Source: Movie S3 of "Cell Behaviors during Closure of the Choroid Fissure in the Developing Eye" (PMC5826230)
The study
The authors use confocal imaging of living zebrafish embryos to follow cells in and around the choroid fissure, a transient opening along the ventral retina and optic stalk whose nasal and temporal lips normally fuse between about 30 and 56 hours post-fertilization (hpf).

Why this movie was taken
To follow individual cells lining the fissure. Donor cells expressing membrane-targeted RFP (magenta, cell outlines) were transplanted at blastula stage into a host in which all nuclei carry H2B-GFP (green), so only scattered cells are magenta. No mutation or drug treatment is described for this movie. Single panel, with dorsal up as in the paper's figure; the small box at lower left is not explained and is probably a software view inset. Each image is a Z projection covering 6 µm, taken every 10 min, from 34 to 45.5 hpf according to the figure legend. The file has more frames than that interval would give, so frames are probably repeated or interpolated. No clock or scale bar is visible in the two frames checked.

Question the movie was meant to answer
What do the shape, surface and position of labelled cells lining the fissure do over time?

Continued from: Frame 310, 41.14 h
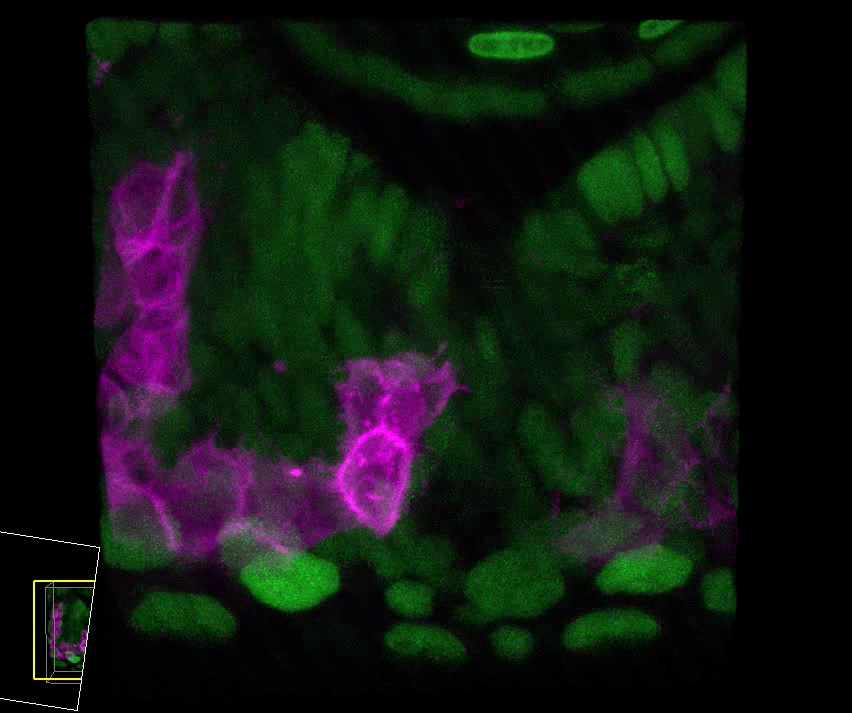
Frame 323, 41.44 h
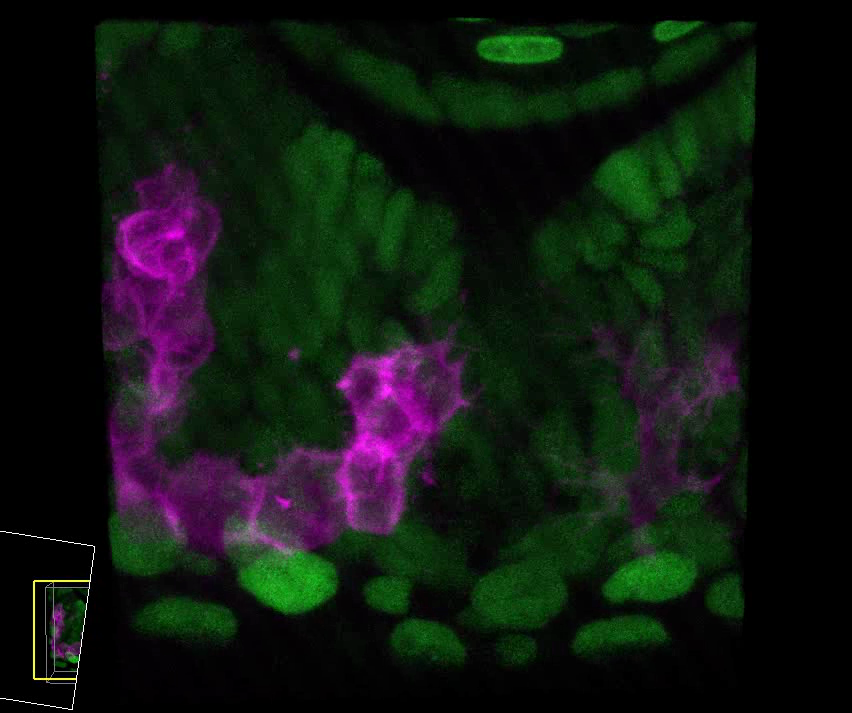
The ventral lip cell divides here, confirming that its rounding was mitotic. It stays smooth and bright-rimmed through 41.23 h, and by 41.30 h a crosswise boundary separates a small round dorsal daughter from a larger ventral wedge, so the daughters lie stacked along the lip. The curved internal membrane at 41.14 h was gone by 41.18 h, so it was not an early partition. The daughters then lose their smooth outlines: the dorsal one merges its contour with the lip cluster and the ventral one becomes blocky against the polygonal sheet. Both probably relax mitotic cortical tension and rebuild junctions, keeping the lip continuous.

In the opposite retinal lobe, a host nucleus turns granular, then a compact bar at 41.30 h, consistent with chromosome condensation and metaphase. Proliferation thus continues on both sides.

Dorsal lip cells regrow short spikes, some toward the cleft. Opposite, the mesenchyme-like cell replaces its broad ventral sheet with branched processes, but no bridge across the gap is visible.

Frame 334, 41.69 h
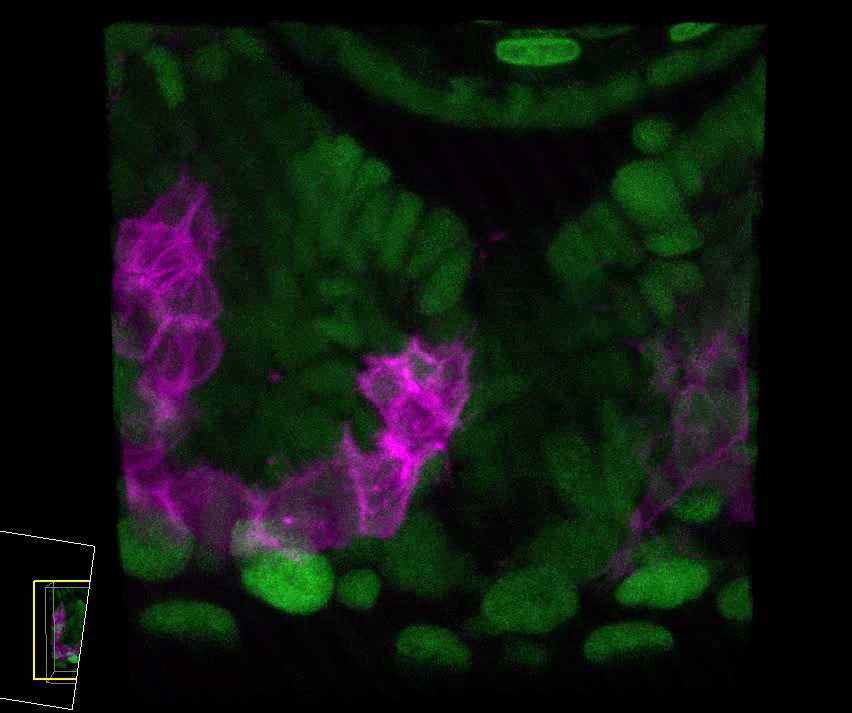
Retinal neuroepithelium next to the open fissure divides, this time with chromosomes as proof. Just dorsal to the lip cluster, a host nucleus condenses into a crosswise H2B-GFP bar by 41.64 h, and by 41.69 h two parallel bars lie one above the other. This fits metaphase followed by anaphase within about one acquisition, with daughters separating dorsoventrally. In the donor column, the large round cell gives way to smaller partitioned outlines, another likely division.

The recently divided lip cell's ventral daughter re-spreads, becoming a wedge along a sharp border with its polygonal neighbour. From 41.53 h the dorsal end of that border rises into a point, a spike by 41.69 h, probably actin-driven probing during junction rebuilding. A notch opens between it and the lip cluster, although contact persists ventrally.

Cleft-directed protrusions stay transient: a long dorsal spike at 41.53 h shortens, and a fine filament at 41.57 h is soon lost. Opposite, the mesenchyme-like cell spreads, then shows a long, straight ventral process, but no lasting bridge crosses the gap.

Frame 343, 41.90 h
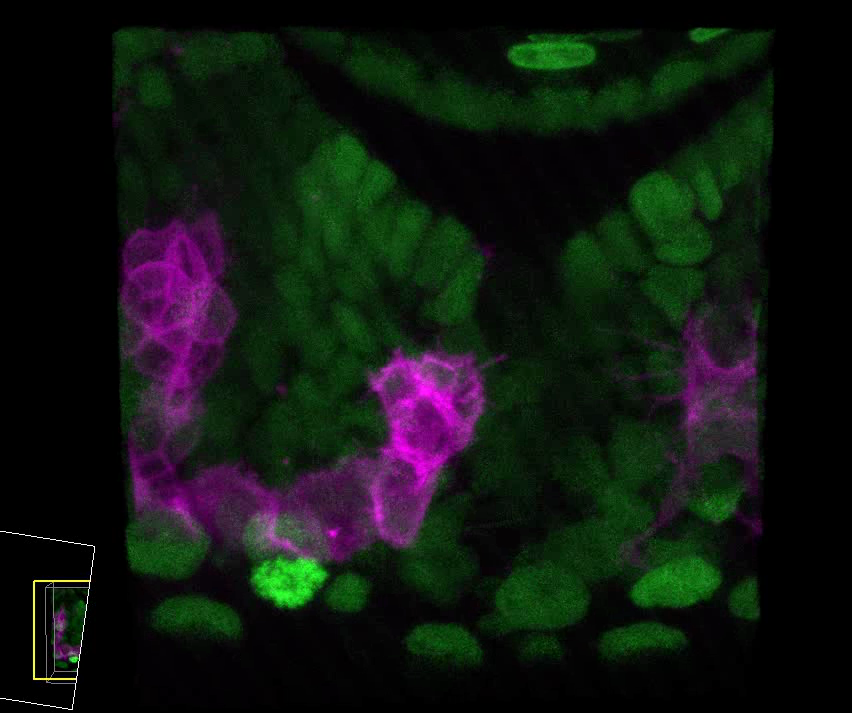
A cell just outside the eye's ventral edge enters mitosis here. Its H2B-GFP nucleus, under the polygonal sheet, is large and smooth at 41.69 h, begins shrinking and by 41.90 h is a compact, bright cluster of granules. This fits chromosome condensation in prophase or prometaphase; a dying nucleus could also condense, but usually into fewer smooth fragments. Beside the lip, the paired anaphase bars are gone by 41.76 h, probably as the daughters' chromatin decondensed.

The re-spreading lip daughter forks its dorsal spike at 41.76 h while a fine thread from the lip cluster points toward it. By 41.90 h the spike is gone, the notch has narrowed and the daughter is a smoother oval, consistent with restored contact with its neighbours.

The lip cluster extends a new cleft-directed spike. Opposite, the mesenchyme-like cell becomes compact with several fine, roughly parallel filopodia pointing inward. Some overlie host retinal nuclei, so it may be probing retina. The two donor groups still do not meet.

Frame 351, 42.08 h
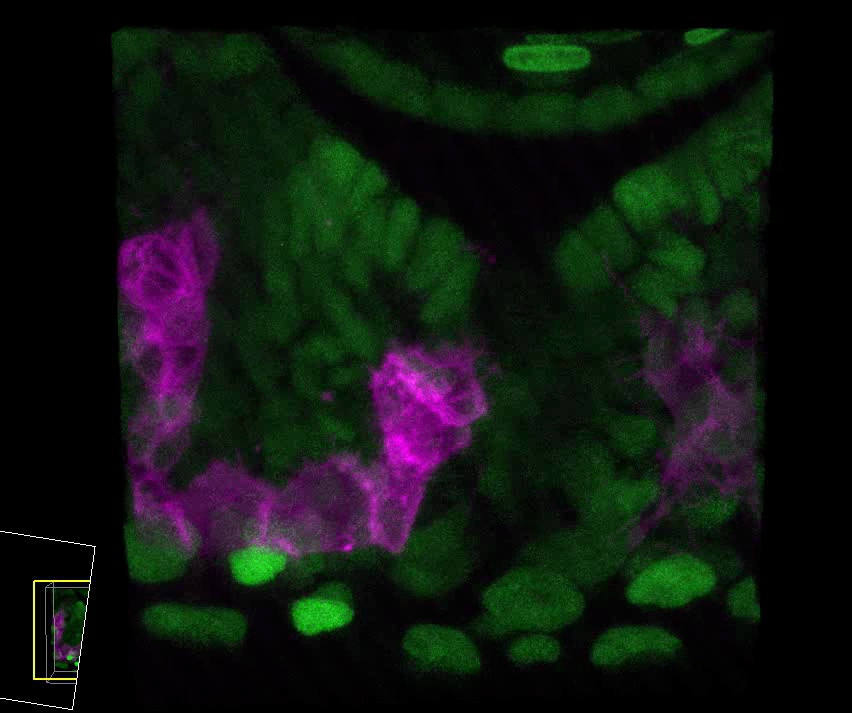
The mitotic cell just outside the ventral eye completes division, confirming that its granular H2B-GFP was condensing chromosomes and not a dying nucleus. The chromatin tightens by 41.97 h, and one acquisition later it has become two well-separated masses, one rounded beneath the polygonal sheet and one irregular and more superficial. Metaphase and early anaphase fell between acquisitions. By 42.08 h both are smooth, larger ovals, as expected when chromatin decondenses and nuclei re-form. The daughters lie obliquely, one near the flat nuclei, so the parent could be surface ectoderm or periocular mesenchyme.

The lip daughter loses its smooth oval outline and becomes a narrow, textured wedge, still attached to the lip cluster and polygonal cell, probably as its mitotic cortex finishes relaxing. The midbody-like spot persists at the sheet's ventral edge.

The lip cluster's cleft-directed spike is gone by 41.97 h, replaced by a pointed, then blunter corner. Opposite, the mesenchyme-like cell exchanges its parallel filopodia for a lacy, star-like form with a thin dorsal process. The two still do not meet.

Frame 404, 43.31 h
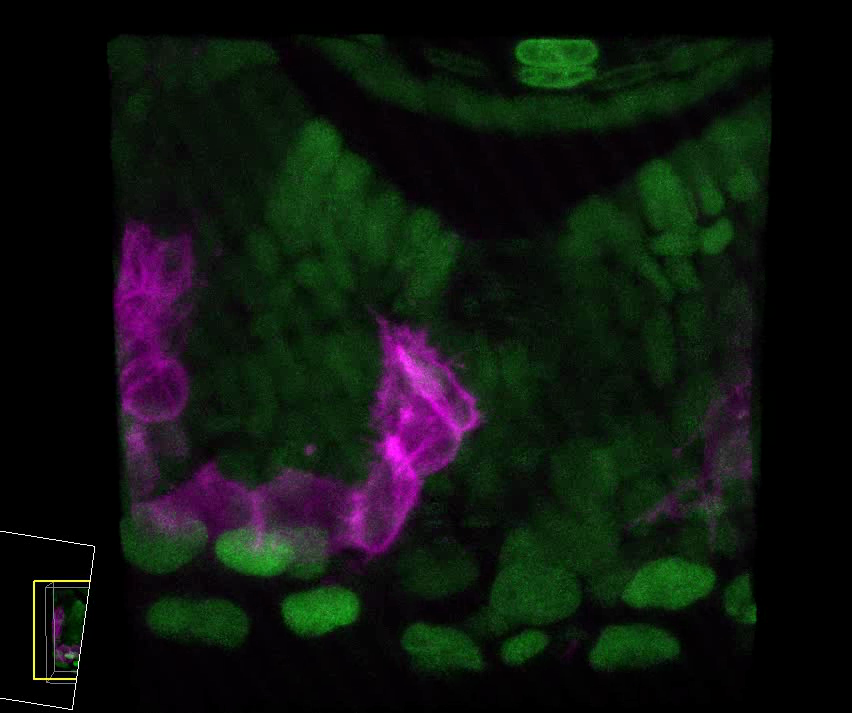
The lip cells are lengthening into an oriented group, probably as cortical actomyosin and strengthened junctions reshape cells that stay attached. The rounded cluster becomes taller, and its cleft-side cell narrows beside a bright oblique boundary, with a tapered corner toward the gap. This repeats the first pass near 37.33 h, when the nuclei were hidden. The corner gains no ground, so this is elongation in place. The newer lip daughter becomes a smooth spindle still joined to both neighbours, while its retina-facing spikes come and go. Dorsal spikes also turn over. The midbody-like spot is lost, through shedding, uptake or leaving the slab.

Retinal proliferation continues on both sides. A host nucleus dorsal to the lip forms a bar at 42.73 h and two stacked bars at 42.80 h, and another in the opposite lobe is granular by 42.98 h and two bars by 43.17 h, consistent with anaphase. Smooth round donor cells in the retinal column at 42.68 and 43.31 h are candidates without chromosomal proof.

Opposite, the mesenchyme-like cell reaches ventrally toward the cleft around 42.89–43.10 h, then mostly withdraws outward. Dim H2B-GFP haze now spans the cleft beneath the lens, but unresolved nuclei and 6 µm projection prevent reading it as fusion.

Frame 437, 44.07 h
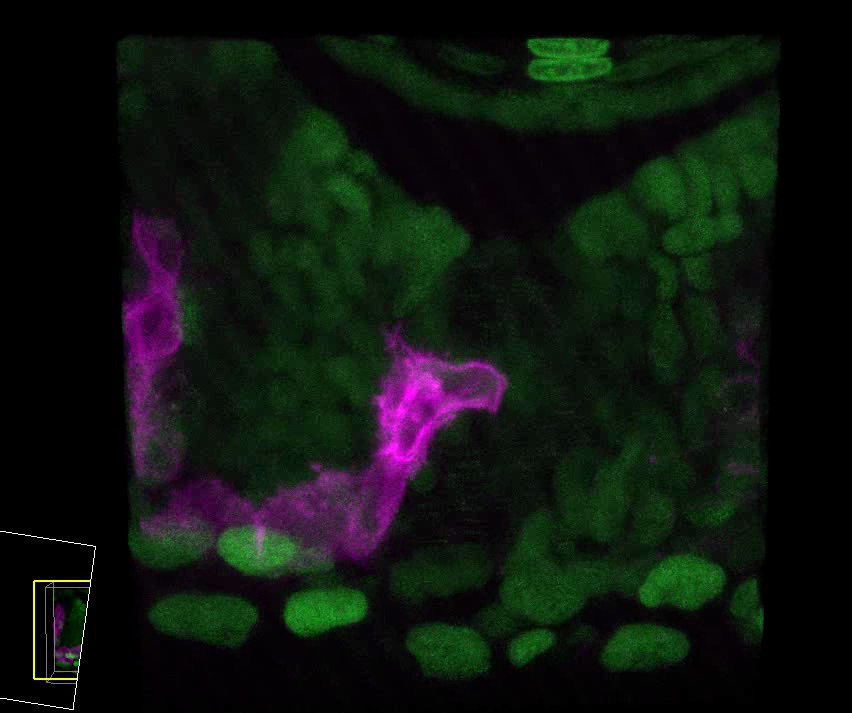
The cleft-side lip cell swings into a crosswise arm, now seen in its nuclear context. Its tip moves toward the opposite side by about half a nuclear width as it swings, by 43.5 h, then gains little reach while its lower flank hollows out and the tip becomes blunt by 44.07 h. Cortical tension, with attachment at its base, could explain this. A fine ventral filament from the arm at 43.81–43.93 h is soon lost.

The dark space below the arm is probably a vessel and not an empty cleft: horizontal H2B-GFP streaks cross it at 43.81 h, as nucleated blood cells leave when they race through a scanned line. In other zebrafish eyes, pioneer cells of the fissure margin extend over the hyaloid vein to make the first contact (PMC7215994), so the arm may be such a cell. A hazy nucleus near its tip has faded by 44.07 h, leaving contact unproven.

The spindle cell narrows and stays attached, but its border with the polygonal sheet softens. In the ventral tissue opposite, a host nucleus condenses at 43.42 h and is two masses by 43.56 h; a third bar below may be a second mitosis. The mesenchyme-like cell withdraws, sends a long process back toward the cleft by 43.93 h, and is reduced to fragments in the slab at 44.07 h.

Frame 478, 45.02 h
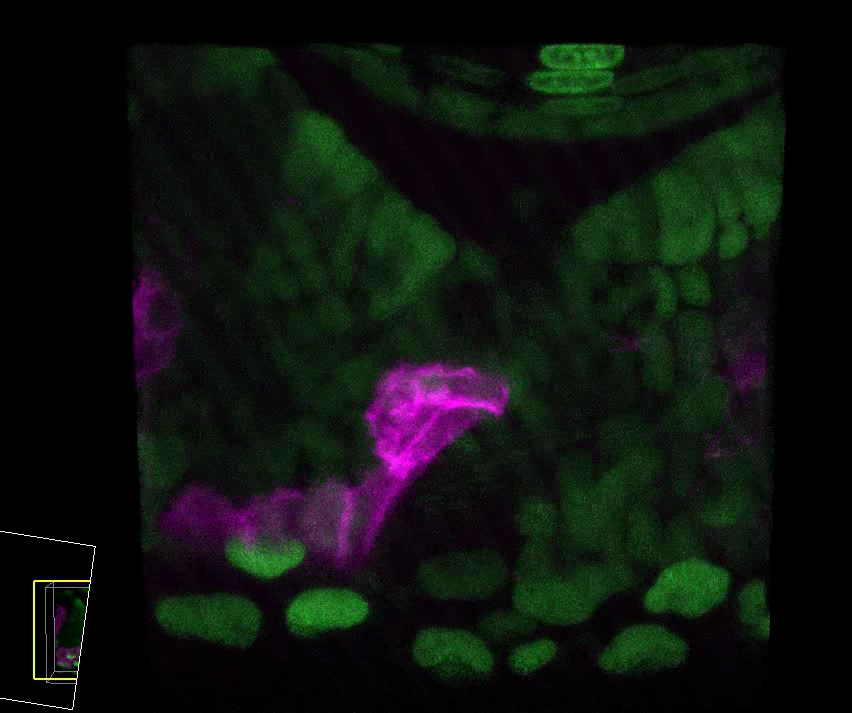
The lip cells are adding a second stretched cell alongside the arm, so the group broadens toward the cleft without reaching further. From 44.53 h a bright, curved boundary underlines the arm, and the cell beneath it lengthens along this edge until, by 45.02 h, it fills the former hollow and forms a fan narrowing to the cluster's base. Neighbours probably elongate together through shared junctions and actomyosin tension. The arm's corners flare briefly, then taper.

The arm now lies between two probable vessels. A rounded dark space between it and the lens shows horizontal H2B-GFP streaks at 44.14–44.32 h and compact nuclei inside at 44.76–44.83 h, most simply blood cells; streaks also cross the space below the arm. In other zebrafish eyes, fusion begins between the hyaloid artery and vein and separates them (PMC7215994), and this layout fits that step. Whether host cells complete the bridge beyond the tip is not resolved.

The dorsal spike is gone by 44.53 h, while short spikes crowd the retina-facing side by 44.85 h and are largely lost as it rounds. The spindle cell's border with the polygonal sheet sharpens from 44.39 h and persists, so its softening was temporary. A round cell in the retinal column at 44.53–44.69 h is another candidate mitosis.

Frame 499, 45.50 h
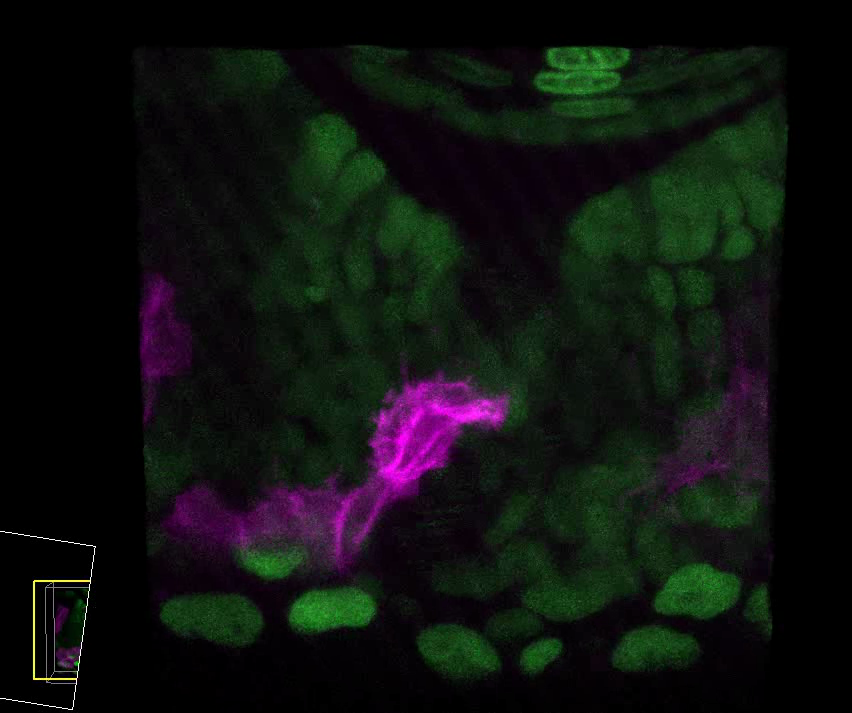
The lip cells compact and roughen while staying joined, so the movie ends with active remodelling and no visible completed fusion. The arm narrows, carries fine filaments at its tip at 45.27–45.41 h, then ends blunt and without gaining reach. The cell beneath it draws back toward the cluster's base, partly reopening the hollow, so the added breadth was temporary. Short spikes and one longer dorsal spike cover the retina-facing side by 45.50 h, probably from renewed actin activity. The spindle cell slims to a lens-shaped outline yet keeps both neighbours. A dim host nucleus caps the arm's tip through this interval, so the arm probably abuts an unlabelled cell; which lip that cell belongs to, and whether it joins the opposite lobe, is not shown.

A fine filament hangs below the arm's tip at 45.22 h. Bright, thread-linked RFP bodies appear ventral to it at 45.27 h, shrink by 45.34 h and then vanish, replaying those of the first pass. Membrane shed by the arm, a phagocyte carrying donor debris or a fragmenting donor cell could explain them. Opposite, the mesenchyme-like cell again spreads lacy processes into the slab.

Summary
The choroid fissure closes when two neuroepithelial lips meet, lose the basement membrane between them and rejoin as continuous epithelium. This movie follows one lip's remodelling but shows no completed fusion. The file plays the recording twice, first with membrane RFP alone, then from label 40.17 h with H2B-GFP nuclei. Label times are therefore compressed about two-fold; estimated real ages are in parentheses and are approximate, because the file holds more acquisitions than the stated interval allows.

At the start (34 h), donor lip cells form a compact, lobed cluster beside the cleft, and a thin lamella from a mesenchyme-like cell opposite reaches the cluster's base, withdrawing by label 40.74 h (about 35 h). Early on, two cells of the polygonal sheet and a lip cell (label 41.30 h, about 36.5 h) divide, while surfaces turn over short spikes. By label 43.31 h (about 41 h) the lip cells lengthen, and by 44.07 h (about 42.5 h) one has swung into a crosswise arm. The arm lies between two spaces crossed by streaks that are probably blood cells in vessels. It then flares, tapers and blunts with little gain in reach.

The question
The movie answers this partly. Shape is clear: lip cells change from rounded lobes (34.00 h) to elongated, closely apposed cells (37.33 h, first pass), then a crosswise arm above a slender spindle (45.50 h), with mitotic rounding along the way. Surface is also clear: filopodia-like spikes point toward both cleft and retina, and most are replaced between acquisitions (40.93, 41.90 and 45.50 h). Position changes modestly: cells keep their neighbours, and by 43.5 h the cluster's tip has moved across by more than one nuclear width relative to its own lobe, then stops. The gain toward the opposite lobe is smaller and less certain because that lobe drifts too. A host nucleus caps the arm's tip at the end, but fusion is unproven, because the opposite lip has no clear donor outline and basement membrane is unlabelled.

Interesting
1. Cells divide at and beside the open margin: a donor lip cell splits at label 41.30 h, and a nearby host nucleus reaches anaphase at 41.69 h. Division might loosen the lip before it elongates. The divisions are near certain, the role speculative. Blocking mitosis from 34 h and measuring lip shape and closure would test it.

2. The arm extends between two probable vessels, and a spindle cell ties it to a flat polygonal sheet, possibly pigmented epithelium. In other zebrafish eyes, pioneer cells resembling pigment-epithelium precursors cross over the hyaloid vein and separate it from the artery (PMC7215994). The arm may be one; its identity is a guess. An rx2 reporter with endothelial and junction markers, then ablation of the arm or spindle, would test this.

3. The mesenchyme-like cell first lays a lamella against the lip, later extends parallel filopodia over retinal nuclei (label 41.90 h), and RFP fragments appear briefly below the arm (45.27 h). It could sense or remodel the margin, and the fragments could be shed membrane or phagocytosed debris. Confidence is low. A periocular mesenchyme reporter, laminin, death and macrophage markers, and selective ablation would help.

